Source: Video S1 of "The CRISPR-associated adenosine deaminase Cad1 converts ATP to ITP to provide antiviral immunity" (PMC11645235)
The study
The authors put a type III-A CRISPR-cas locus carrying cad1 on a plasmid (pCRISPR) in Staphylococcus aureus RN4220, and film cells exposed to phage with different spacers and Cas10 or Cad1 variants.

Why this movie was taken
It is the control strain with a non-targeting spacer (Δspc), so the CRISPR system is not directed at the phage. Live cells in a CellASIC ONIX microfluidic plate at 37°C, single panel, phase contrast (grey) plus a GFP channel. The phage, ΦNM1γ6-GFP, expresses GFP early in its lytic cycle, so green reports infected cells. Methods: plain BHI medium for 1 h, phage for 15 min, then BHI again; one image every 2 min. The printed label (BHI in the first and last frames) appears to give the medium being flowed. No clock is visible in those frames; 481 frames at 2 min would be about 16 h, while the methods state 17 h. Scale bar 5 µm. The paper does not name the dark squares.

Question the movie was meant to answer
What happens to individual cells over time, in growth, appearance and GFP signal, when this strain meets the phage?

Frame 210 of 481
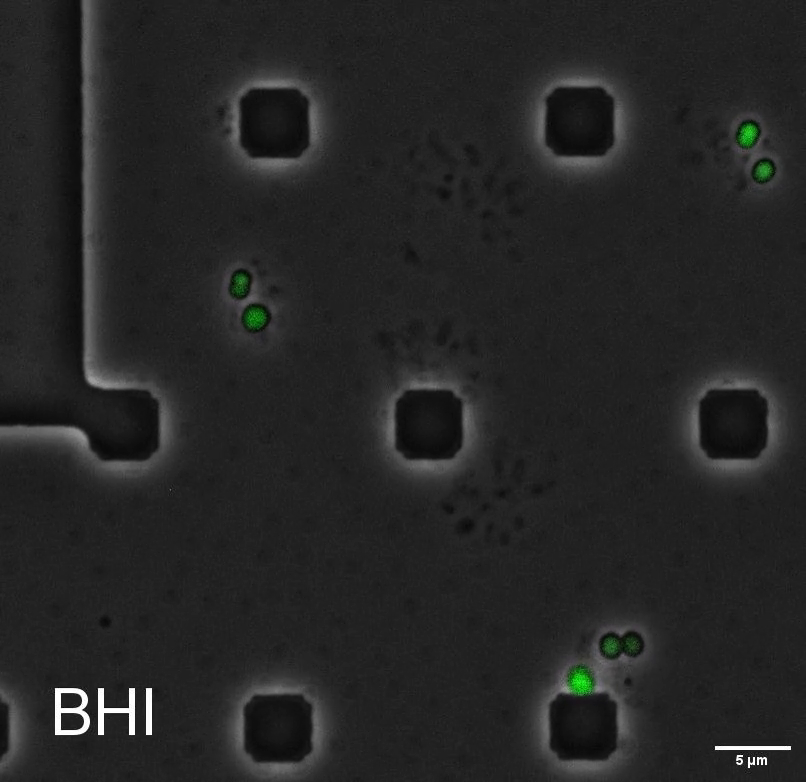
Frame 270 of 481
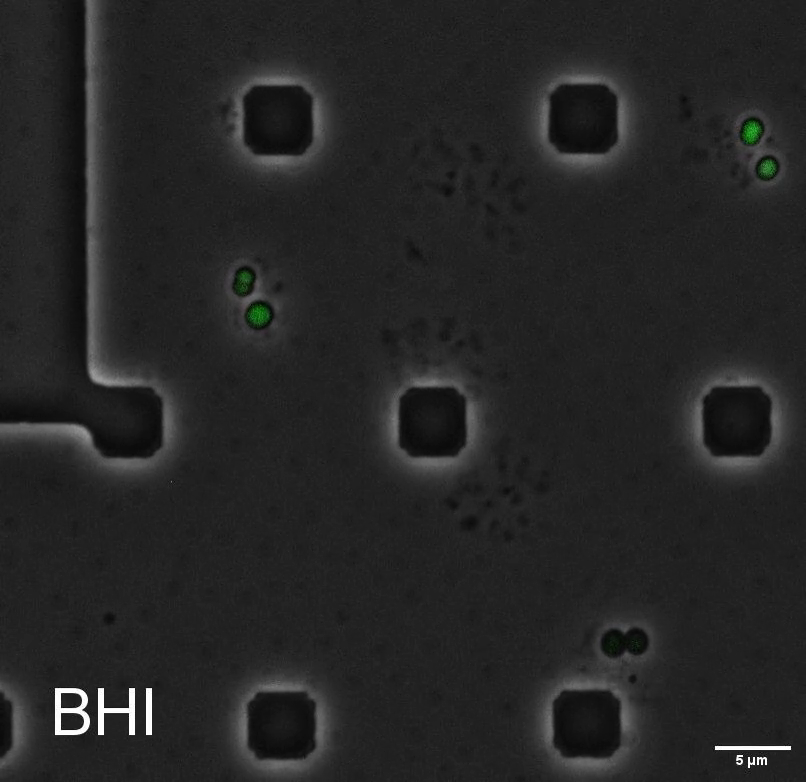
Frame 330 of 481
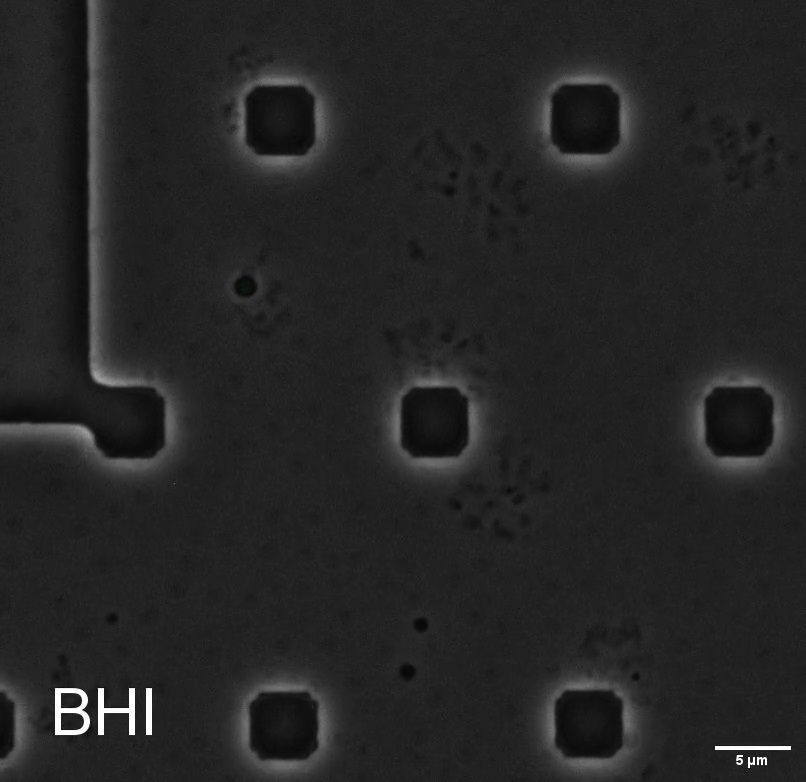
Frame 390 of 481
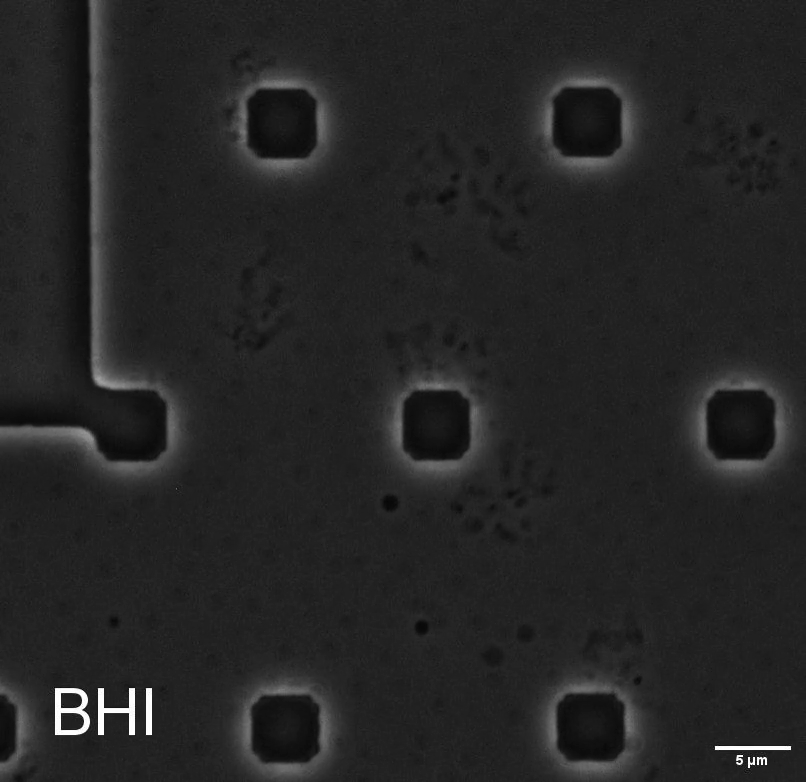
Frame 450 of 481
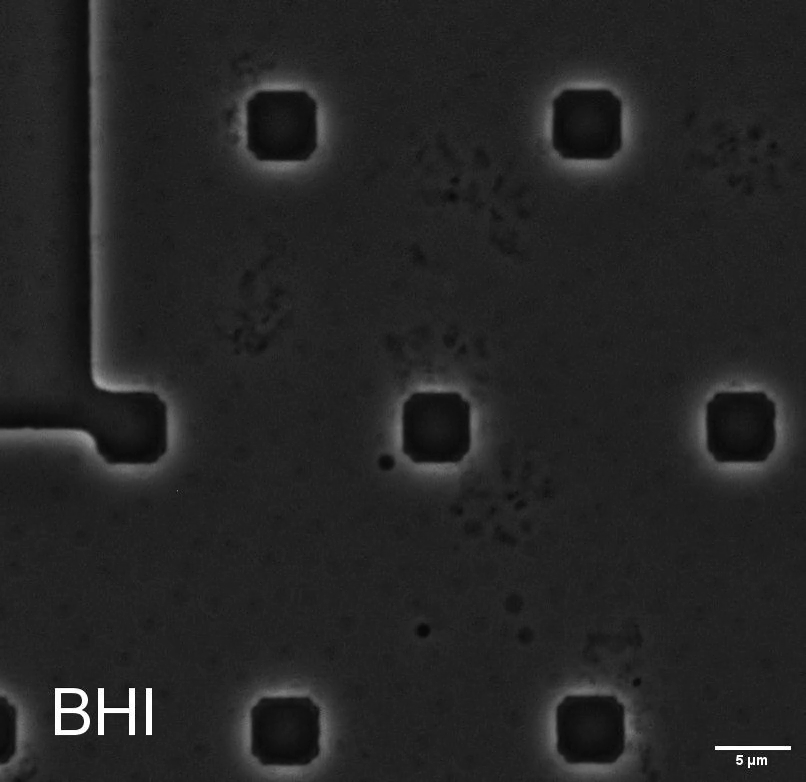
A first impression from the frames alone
Last survivors die in a clustered second wave across separate groups after a long quiet gap. Seen: after the main wave only isolated losses occur (about 246 and 384 min after phage delivery began), followed by roughly 100 min without a death. Then six of the seven remaining bodies break down between about 486 and 576 min in three groups too far apart to touch, and the last is gone by about 658 min. Inference: a constant random hazard would spread such deaths more evenly. A shared clock (exhausted membrane energy, delayed holin triggering, autolysin activation) or a shared change in the chamber could gather them. The background does not predict a second mode of lysis times. Only nine long-lived bodies are available, so chance clustering is possible.

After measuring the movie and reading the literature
Last infected bacteria die late, some after swelling
In one field of phage-infected Staphylococcus, six of the last seven cells broke down within about 90 minutes after a long quiet gap, several after visibly swelling, but there are too few cells to show a second wave or a shared clock.

First, what could not be tested: a second mode needs many non-targeting fields, a shared clock needs chamber records, and the cause needs a dye or mutants. None is available here, and everything below comes from one field.

In this control, CRISPR is not aimed at the phage and most cells turn green and lyse early. The detector counted 55 losses, 46 of them by frame 96.

The late deaths are real. Losses fall at frames 275, 280, 291, 303, 309, 319 and 356: 6 of the last 7 bodies at 488-576 min after phage delivery, the seventh at 650, after 104 min without a loss. Losses at 192 and 232 min and a partial one at 372 min were overlooked by the first reader. Frames are not duplicated, and focus, background and pillar size are flat.

A second wave is not established. From frame 96, the cluster test is not significant even against constant hazard (P=0.13 for 12 bodies, 0.51 for 9 units), and a single rising-hazard curve gives the cluster (P=0.27) and the gap (P=0.45). What is supported is narrower: the tail is too even for constant hazard (CV P=0.017 for 12 bodies, 0.041 for 9 units). Starting at frame 160 strengthens the cluster (P=0.006), but that start was chosen afterwards and merging touching cells weakens it to 0.11.

The traces add a feature. Before loss, 3 of 5 late traces enlarge by about 18-20%, and 2 of 5 by only 5-6%. None of the 4 early-tail traces enlarges just before loss, but two of them (G, D) had enlarged earlier while gaining green, so the contrast is one of timing. The final cell showed no clear swelling of its own. Green falls faster late on, against a slow decline already present. Onsets are at frames 271-291 in two groups about 33 µm apart, but 213 in the low doublet, which speaks against one clock.

My inference is that a minority of infected cells stalls and becomes more likely to break down with age. Passive failure of dead walls is not excluded. MMC7 shows no detected loss in frames 270-325 and MMC6 one; these are other strains, and the detector misses dim cells.

The paper says such cells 'lyse shortly after', while its Fig 7E pictures survivors at 200 and 400 min and a dark body at 600. Variable lysis timing (PMC3166277) and stalled infection (PMC10761892) are known; what remains is a small descriptive case.

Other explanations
1. Chance grouping within one broad tail (0.30). For: cluster test from frame 96 not significant, Weibull fits, neighbours not independent. Against: constant hazard disfavoured by CV. Does not address swelling.
2. Passive wall weakening or autolysis of already dead cells with osmotic swelling (0.13). For: swelling without division, falling green. Against: bodies stay dark in phase until a sudden loss. No viability dye, not excluded.
3. Shared chamber change (0.08). For: A/B onsets within 40 min; a slight rise in drifting particles. Against: background, focus and frame differences flat; C began about 2 h earlier; MMC7 has no detected loss then (weak, may be another chamber).
4. New infection or lysis-from-without by released phage (0.03). Against: green falls, not rises; C swelling (213) precedes its neighbour's partial loss (217); the nearest earlier loss before 275 is at 223. Not tested directly.
5. Imaging artefact (0.01): checks argue against.

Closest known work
Nearest opened: PMC3166277 (passages). Single-cell lysis times of induced lambda lysogens vary, and more with weak late promoter or slow growth. Same: variable lysis timing in single cells. Differs: E. coli, SD about 3-18 min, no hours-late group or swelling in the passages read.
PMC10761892 (passages): phages hibernate in dormant P. aeruginosa; such hosts are expected to die at latest on resuscitation. Same: stalled infection and late death. Differs: starved cultures; here fresh medium, and a stall is only inferred.
PMC6832632 (passages): synchronized lysis-inhibition collapse in T-even phages, driven by released virions. Same: delayed, grouped lysis. Differs: virion-driven; not tested here.
PMC13371907 (not opened): lysis-trait heterogeneity inferred for a cyanophage.
Left as new: only a description in one S. aureus field of hours-late lysis with prior swelling in 3 of 5 late traces (small in 2). No mechanism is new.

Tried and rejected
First per-cell traces used wrong coordinates (caption offset) and were discarded; a check replaces them. The broad onset fit put C at 204 and failed for A1; narrower windows gave 213 and 271, so onset depends on the window by about 10 frames for C. A first loss detector returned nothing; the faster one recovered 9 of the late events but missed 280, 319 and 356. Neighbour-triggered swelling considered: C beside the pillar body starts before its neighbour's partial loss, and B2 has no neighbour loss at onset. Flow, focus or background change at frames 275-320: none found. Not run: area at other thresholds, and per-cell sizes of main-wave cells before lysis.

